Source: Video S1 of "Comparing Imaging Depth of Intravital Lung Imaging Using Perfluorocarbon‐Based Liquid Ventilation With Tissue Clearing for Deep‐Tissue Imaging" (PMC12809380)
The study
The authors image the lung surface of living, anaesthetised, ventilated mice through a suction window on an inverted microscope. They use partial liquid ventilation with an oxygenated perfluorocarbon (perfluorotributylamine) to replace air in the alveoli, and test how this affects imaging.

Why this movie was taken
It serves as a check on delivery of the liquid to the imaged region. The mouse was ventilated with pure oxygen, ventilation was stopped for 60-90 s, then 120-150 µl of perfluorocarbon was given through a fine tube in the tracheal cannula. Suspended in it were 50 nm red fluorescent silica particles (red; single particles or agglomerates). Cyan is tissue autofluorescence, which outlines the alveoli without added label. The strain is not stated for this movie (the study used C57BL/6 and LysM-eGFP mice). Single-panel confocal time lapse; printed clock in min:sec, 0:00 to 1:30. Scale bar 50 µm.

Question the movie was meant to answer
Do particles carried in the perfluorocarbon appear in the imaged alveoli, and if so when, where and how are they distributed?

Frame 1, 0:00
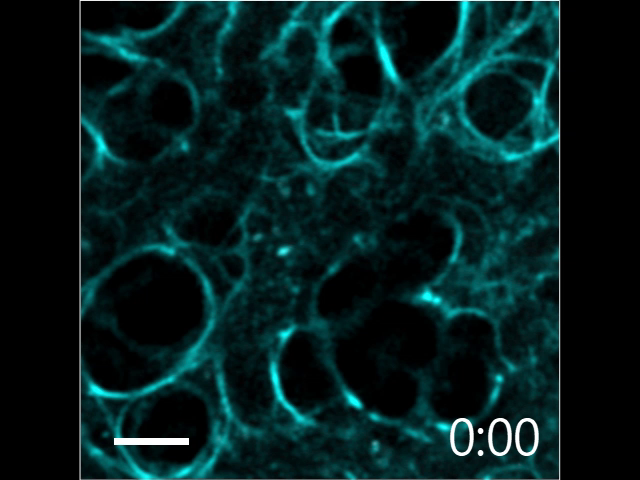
The alveoli just beneath the pleura of a living mouse lung are the end of the airway tree: thin-walled sacs where oxygen crosses epithelium and capillary endothelium into blood. Elastin and collagen in the septa give the walls their recoil and probably much of the autofluorescence outlining them, while surfactant normally lowers surface tension at the air-liquid lining so that small sacs stay open. Perfluorocarbon replaces that gas with a dense, oxygen-carrying liquid, removing much of the air-liquid interface. The suspended silica particles should reveal whether liquid given at the trachea travels through the bronchioles this far.

For now, no clear particle signal lies in the alveoli. Their lumens, roughly 40-80 µm across, are dark, so they cannot show by themselves whether they hold gas or unlabelled liquid. A few pale specks in the tissue between them are more likely broadly autofluorescent cells, perhaps macrophages, than particles. Several sacs are open and rounded, yet broad, hazy tissue separates them, wider than normal septa. That would fit partial collapse: with ventilation stopped, blood keeps absorbing the pure oxygen and no nitrogen remains to splint the sacs. Septa or pleura cut obliquely could look similar, so one frame cannot settle it.

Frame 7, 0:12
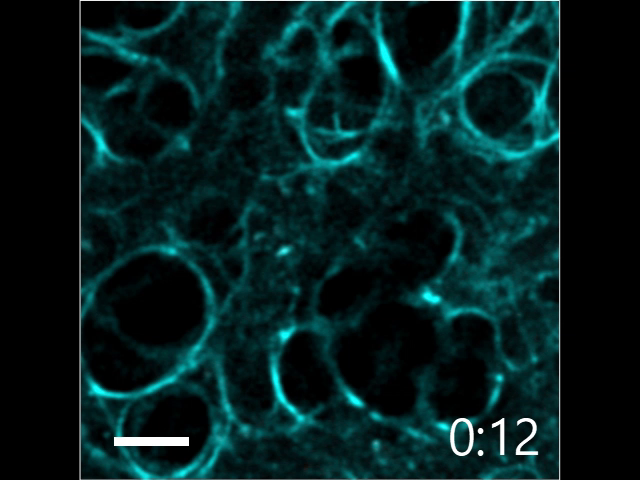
The alveoli hold their shape over these 12 seconds, and no clear particle signal appears in their lumens or along their walls. Perfluorocarbon carrying detectable particles has therefore not visibly reached this plane. It may still be in the larger airways, held up behind gas or distributed to other lobules, although unlabelled liquid or single particles too dim to detect could already be here.

The large open sacs keep their diameters, and the hazy tissue between them does not visibly widen. If oxygen absorption has partly collapsed this region, the collapse is not visibly advancing on this timescale. Elastic tethering by neighbouring septa, surfactant and the suction window could all help keep the open sacs stable.

A small sac beside the alveolar cluster becomes clearer and fainter repeatedly, and septa elsewhere sharpen or fade. This is probably heartbeat-driven tissue motion through the thin optical section, rather than sacs opening and closing.

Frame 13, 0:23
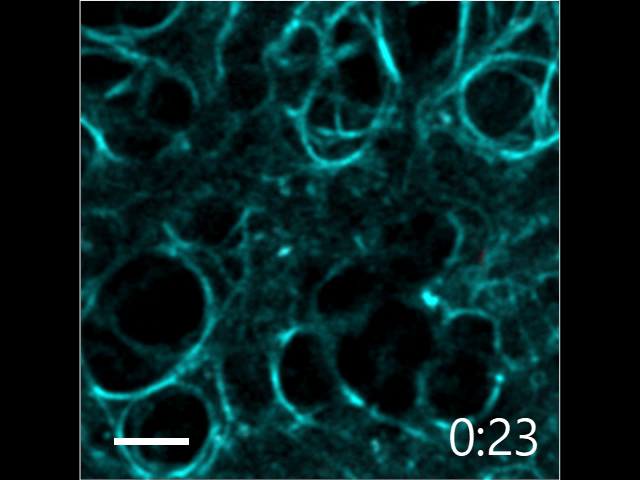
The open airspaces are becoming slightly cloudier while they wait for liquid. The large sacs keep their outlines, but clear lumen falls from about 24% to about 20% of the field between 0:12 and 0:23, and faint haze thickens inside several sacs. With ventilation stopped, this would fit blood absorbing oxygen so that septa slowly fold in; pure oxygen is absorbed much faster than poorly soluble nitrogen [PMC13363232]. A slow drift in depth could produce the same loss, so progressing collapse is only probable.

The first faint signals that could be silica particles also appear. At 0:18 a weak speck lies in the narrow, dark airspace between the lower-left septum and the crescent-shaped sac, and it is gone by the next frame. At 0:23 a different one, a streak several micrometres long, lies in the hazy tissue beside the alveolar cluster. A 50 nm particle held still would look like a small spot, so the streak may be an agglomerate or a particle moving during the scan. Detector noise or a passing autofluorescent blood cell remains possible.

Two single-frame signals in different places do not show that perfluorocarbon is filling these alveoli. Septa still fade and sharpen, consistent with continued tissue motion through focus.

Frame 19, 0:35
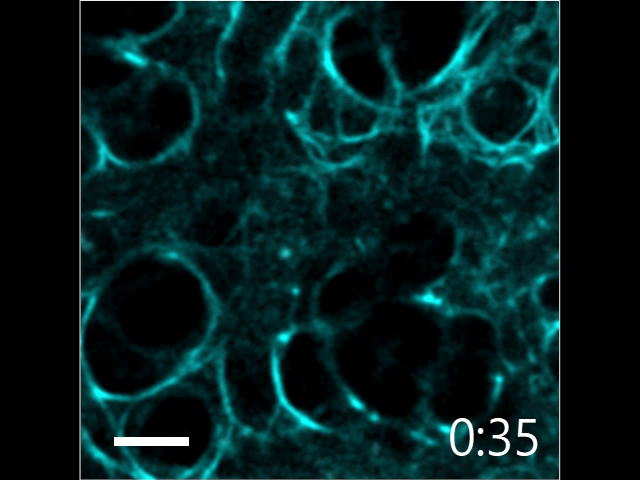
The lung abruptly opens across the whole field between 0:33 and 0:35, reversing a slow clouding. Until 0:33 clear lumen kept shrinking, from about 20% of the field at 0:23 to about 17%, and tissue in the lower half shifted by about 2 µm. Slow gas absorption with early collapse could do this, as could a drift in depth.

At 0:35 clear lumen jumps to about 26%, in every region. Near the alveolar group with the thin internal septum, two large, dark lumens separated by a septum now occupy the plane. The upper-left sac becomes wider and rounder, the crescent-shaped sac's lumen enlarges by about a quarter, and another lumen appears at the edge of the field. The small round sac at the upper right instead becomes slightly shorter, as if its neighbours press on it through shared walls.

This probably reflects a rapid rise in pressure or volume, such as the instilled bolus pushing gas or liquid ahead of it and reopening partly collapsed sacs. Because the change is field-wide, a sudden shift in depth may contribute, although several specks stay in view and one sac shrinks while others grow.

No clear particles accompany the change, so what fills the lumens remains unknown. The 0:23 streak was gone by 0:25, so it was not a lasting deposit in this plane.

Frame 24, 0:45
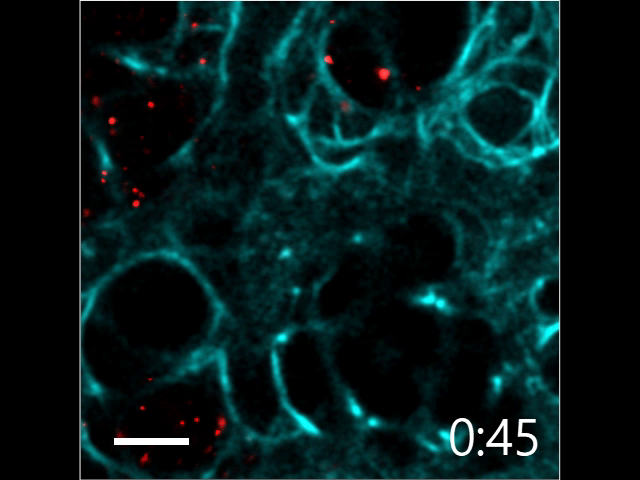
Perfluorocarbon carrying silica particles has now reached these subpleural alveoli, and it arrives sac by sac. The first faint particles enter the upper-left alveoli at 0:37, and many are there by 0:39. Others reach the lower-left corner at 0:39, then spread through the sac there by 0:45. The paired lumens that opened at the top at 0:35 receive theirs only at 0:45: most lie in the smaller of the two or on the septum between them, and a faint one lies just inside the larger. Many particles change position between frames, as expected if moving liquid carries them. The largest spots, several micrometres across, are probably agglomerates.

The large round sac between the two left-hand groups, the small upper-right sac and the central-lower lumens show no clear particles. Separate feeding ducts or trapped gas could explain this, though particle-free liquid would look the same. The paired lumens opened about ten seconds before any particle appeared in them, which supports the bolus having pushed gas or liquid ahead of it.

As particles enter the upper-left sac, it widens, its haze clears and its rounded outline opens toward the large round sac, probably because liquid is displacing gas and changing both wall tension and light refraction.

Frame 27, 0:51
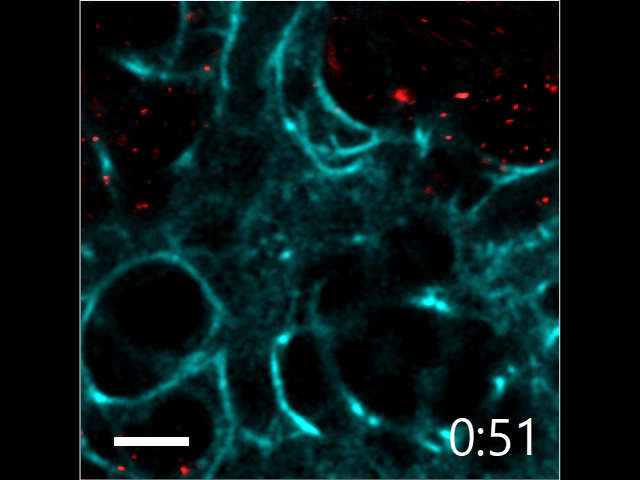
Perfluorocarbon is now filling and reopening the alveoli at the upper right, one after another. At 0:47 the paired lumens at the top open first: their septum fades at its lower end, their floor becomes one smooth arc, and particles line up along a diagonal track inside. The small sac beside them, bounded by several layers of septa, still holds no clear particles. By 0:49 it is nearly twice as tall (about 33 to 63 µm), contains many particles and has a smoother wall, as expected if liquid pressure unfolds pleated septa. This supports partial collapse there, with the liquid replacing an air-liquid interface whose surface tension opposes reopening.

By 0:51 these lumens form one broad, particle-filled space. The septa between them have probably unfolded or moved out of plane, perhaps exposing a shared alveolar duct; rupture is possible but not shown. Roughly parallel particle streaks near the top suggest bulk flow during the scan, since Brownian motion would not align them. A few particles also appear in narrower airspaces just below, beyond a forked septum.

The large round sac and the central-lower lumens still show no clear particles and barely change shape, so recruitment remains local. Particle numbers in the lower-left sac fluctuate as its walls shift, so they do not show steady filling or clearance.

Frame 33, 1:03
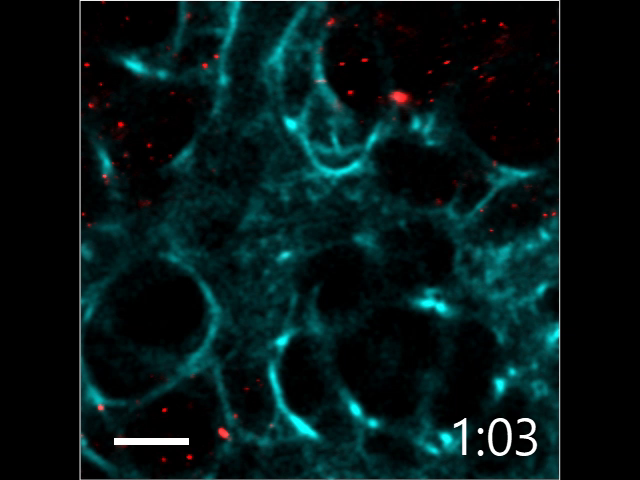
Recruitment now spreads to the airspace just below the particle-filled upper-right sacs. Between 0:53 and 0:55, hazy tissue there gives way to a dark lumen, about 50 µm wide, that stays open through 1:03. Rising liquid pressure, or the pull of expanding neighbours through shared septa, could unfold it. The few particles stay mainly near its forked septum, so whether gas or liquid fills the rest is unclear.

Faint septa intermittently reappear within the broad upper-right space, supporting an unfolded or out-of-plane wall over rupture. Particles there still change position between frames, with streaks at 0:55 and 1:03 suggesting intermittent flow, perhaps driven by heartbeat. Yet one large agglomerate stays beside the septal tip throughout, and another lodges at the lower-left septum from 0:53; both have probably stuck to the lining or been trapped there.

Particles also enter the narrow space beside that septum. The large round sac still shows none clearly inside, although a spot touches its lower wall.

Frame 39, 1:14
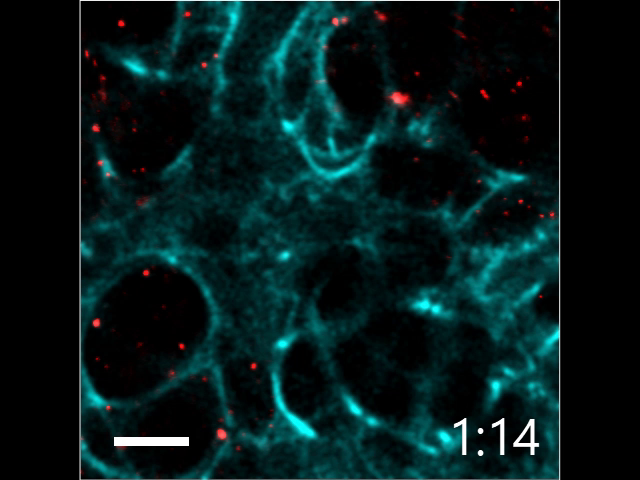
Perfluorocarbon carrying particles now reaches the large round sac that had stayed clear. Several particles first lie inside it at 1:05, none are visible at 1:07, a few return at 1:08, none lie in the open lumen at 1:10, and about six occupy it at 1:12 and again at 1:14. The gaps coincide with hazy wall creeping into the lumen at 1:07 and 1:10, so periodic tissue motion through focus probably hides the particles, and the rise is not a filling rate.

The sac barely widens, unlike the upper-right alveoli, so it was probably already open. Liquid may be replacing oxygen that blood absorbs or perfluorocarbon dissolves, or particles may be mixing into liquid already present. No particle is seen crossing the wall, so an alveolar mouth or interalveolar pore outside the plane remains possible.

The upper-left sac loses its lower end at the same time. That end had been clear and particle-bearing; haze fills it from 1:08 onward, leaving an agglomerate embedded there, while a curved floor reappears above it. Its walls may be folding back as liquid moves elsewhere, or the tissue may have shifted in depth.

In the narrow space beside the lower-left septum, a particle sits at one spot from 1:10, probably stuck to the lining. The central-lower lumens still show no clear particles, so delivery remains patchy.

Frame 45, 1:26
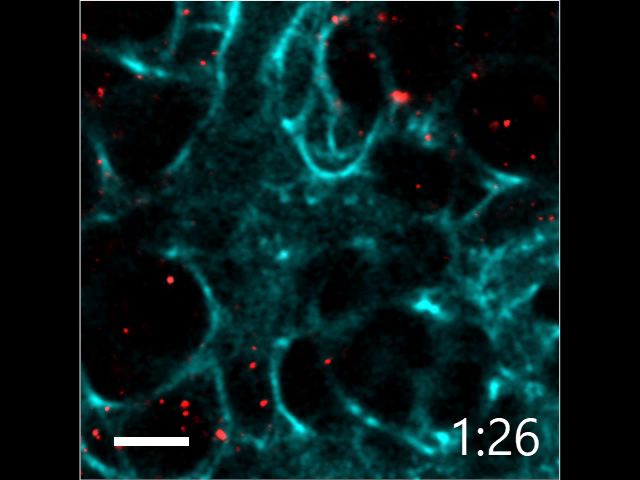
The large round sac now opens on the side facing the upper-left alveoli, probably because liquid pressure recruits the neighbouring airspace. Between 1:14 and 1:16 its upper-left wall disappears and dark lumen replaces the hazy tissue there, while the opposite wall stays in place. The septum may have unfolded or moved out of plane; rupture is not shown. The upper-left sac's lower end stays closed meanwhile, so the new space did not form by that end reopening.

Tissue motion alone is unlikely. The particles lodged on nearby septa sharpen and blur in alternate frames, probably because scanning samples the heartbeat at different phases, yet the new opening persists through both.

Many particles occupy the sac at 1:16 and fewer at 1:26, but they move through the plane, so this is not clearance. One bright agglomerate, probably the same one, drifts slowly from 1:20, suggesting gentle flow.

The neighbouring crescent-shaped sac receives its first clear particles at 1:16, when four lie inside it. They are not seen there at 1:18, then one or two recur by 1:24. The septum between it and the large lumen beyond thins at 1:24, with a faint particle on the far side, and at 1:26 a brighter one lies at that partition. Liquid may therefore be starting to pass, but the large lumen remains almost free of particles.

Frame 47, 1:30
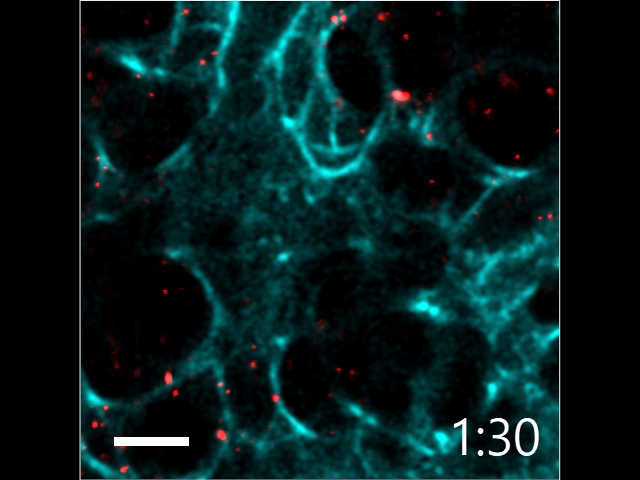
Particle-carrying liquid probably now enters the central-lower lumens that had stayed almost clear. At 1:26 and 1:28 hazy, partly thinned septa still separate the crescent-shaped sac, the large lumen beside it and the airspace above, and particles sit on these partitions. By 1:30 the partitions fade, one broad dark space joins the three, and several faint particles lie inside. This resembles the earlier recruitments. The partition has fluctuated, however, becoming hazier again at 1:28, and the broad opening rests on the last frame alone, so septa moving out of focus remain possible.

Liquid in the large round sac keeps moving: an agglomerate, if the same one, travels about 20 µm and then 45 µm toward the lower wall in successive two-second steps, far too fast for Brownian motion. Short streaks at 1:28 show flow in the upper-right space too. Other particles stay put, including one on the crescent sac's wall at 1:28 and 1:30, probably caught on the lining.

The instilled particles thus reached these alveoli from about 0:37, sac by sac, and remain unevenly distributed, so their density does not measure how full each sac is.

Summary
Alveoli end a branching airway tree, and shared elastic septa couple each sac to its neighbours. Until 0:33 these subpleural sacs kept their outlines, but clear lumen slowly shrank from about 25% to 17% of the field, probably partly because blood absorbed the oxygen while ventilation was stopped. At 0:35 the whole field abruptly opened to about 26%, and new lumens appeared. Pressure from the instilled bolus, pushing gas or liquid ahead of it, is likely, although a shift in depth may contribute.

Particles entered the upper-left alveoli from 0:37, the lower-left corner at 0:39 and the newly opened pair at the top at 0:45. The upper-right sacs filled with particles and opened broadly at 0:47-0:51, and airspace below them opened by 0:55. The large round sac received particles from 1:05; the upper-left sac's lower end clouded over at 1:08, and the round sac opened toward its neighbour at 1:16. The crescent-shaped sac had particles at 1:16, and the large lumen beside it probably followed by 1:30. Liquid therefore seems both to recruit closed airspace and to enter sacs already open. Particle streaks and displacements show that it kept moving, while some agglomerates stayed put, probably stuck to the lining.

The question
Yes: particles given at the trachea appear in the imaged alveoli, from about 0:37 on the clock. The speck at 0:18 and the streak at 0:23 are ambiguous. Frames from 0:39 to 0:51 show clear particles inside lumens, 1:14 shows them in the large round sac, and 1:30 suggests late arrival in the central-lower group. Their distribution is patchy: moving spots in lumens, with a few larger, persistent ones at septa. The movie answers when, where and how clearly for particles in this plane, but only partly for the perfluorocarbon, which is unlabelled. Particle-free liquid could arrive earlier, and spot number measures neither filling nor dose. This is one field in one mouse.

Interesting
1. Opening began about two seconds before the first particles and was field-wide; later openings were abrupt and local. This could mean a pressure front first, then liquid reopening collapsed units at separate thresholds. I am moderately confident, because tissue also moves through focus. Fast volumetric imaging with airway pressure recording would test it.

2. Clear lumen shrank steadily for half a minute before the sudden opening. Oxygen absorption during apnoea fits, but so does slow drift in depth. I am confident in the trend and unsure of its cause. Comparing pure oxygen with air beforehand, in three dimensions and without instillation, would separate these.

3. A large agglomerate stayed within a few micrometres of one septum from 0:51 to 1:30 while nearby particles moved. Surfactant adhesion, a slow-flow corner or macrophage capture could hold it. Retention is clear, its cause is not. Macrophage labelling, altered particle coatings and longer imaging would separate these.

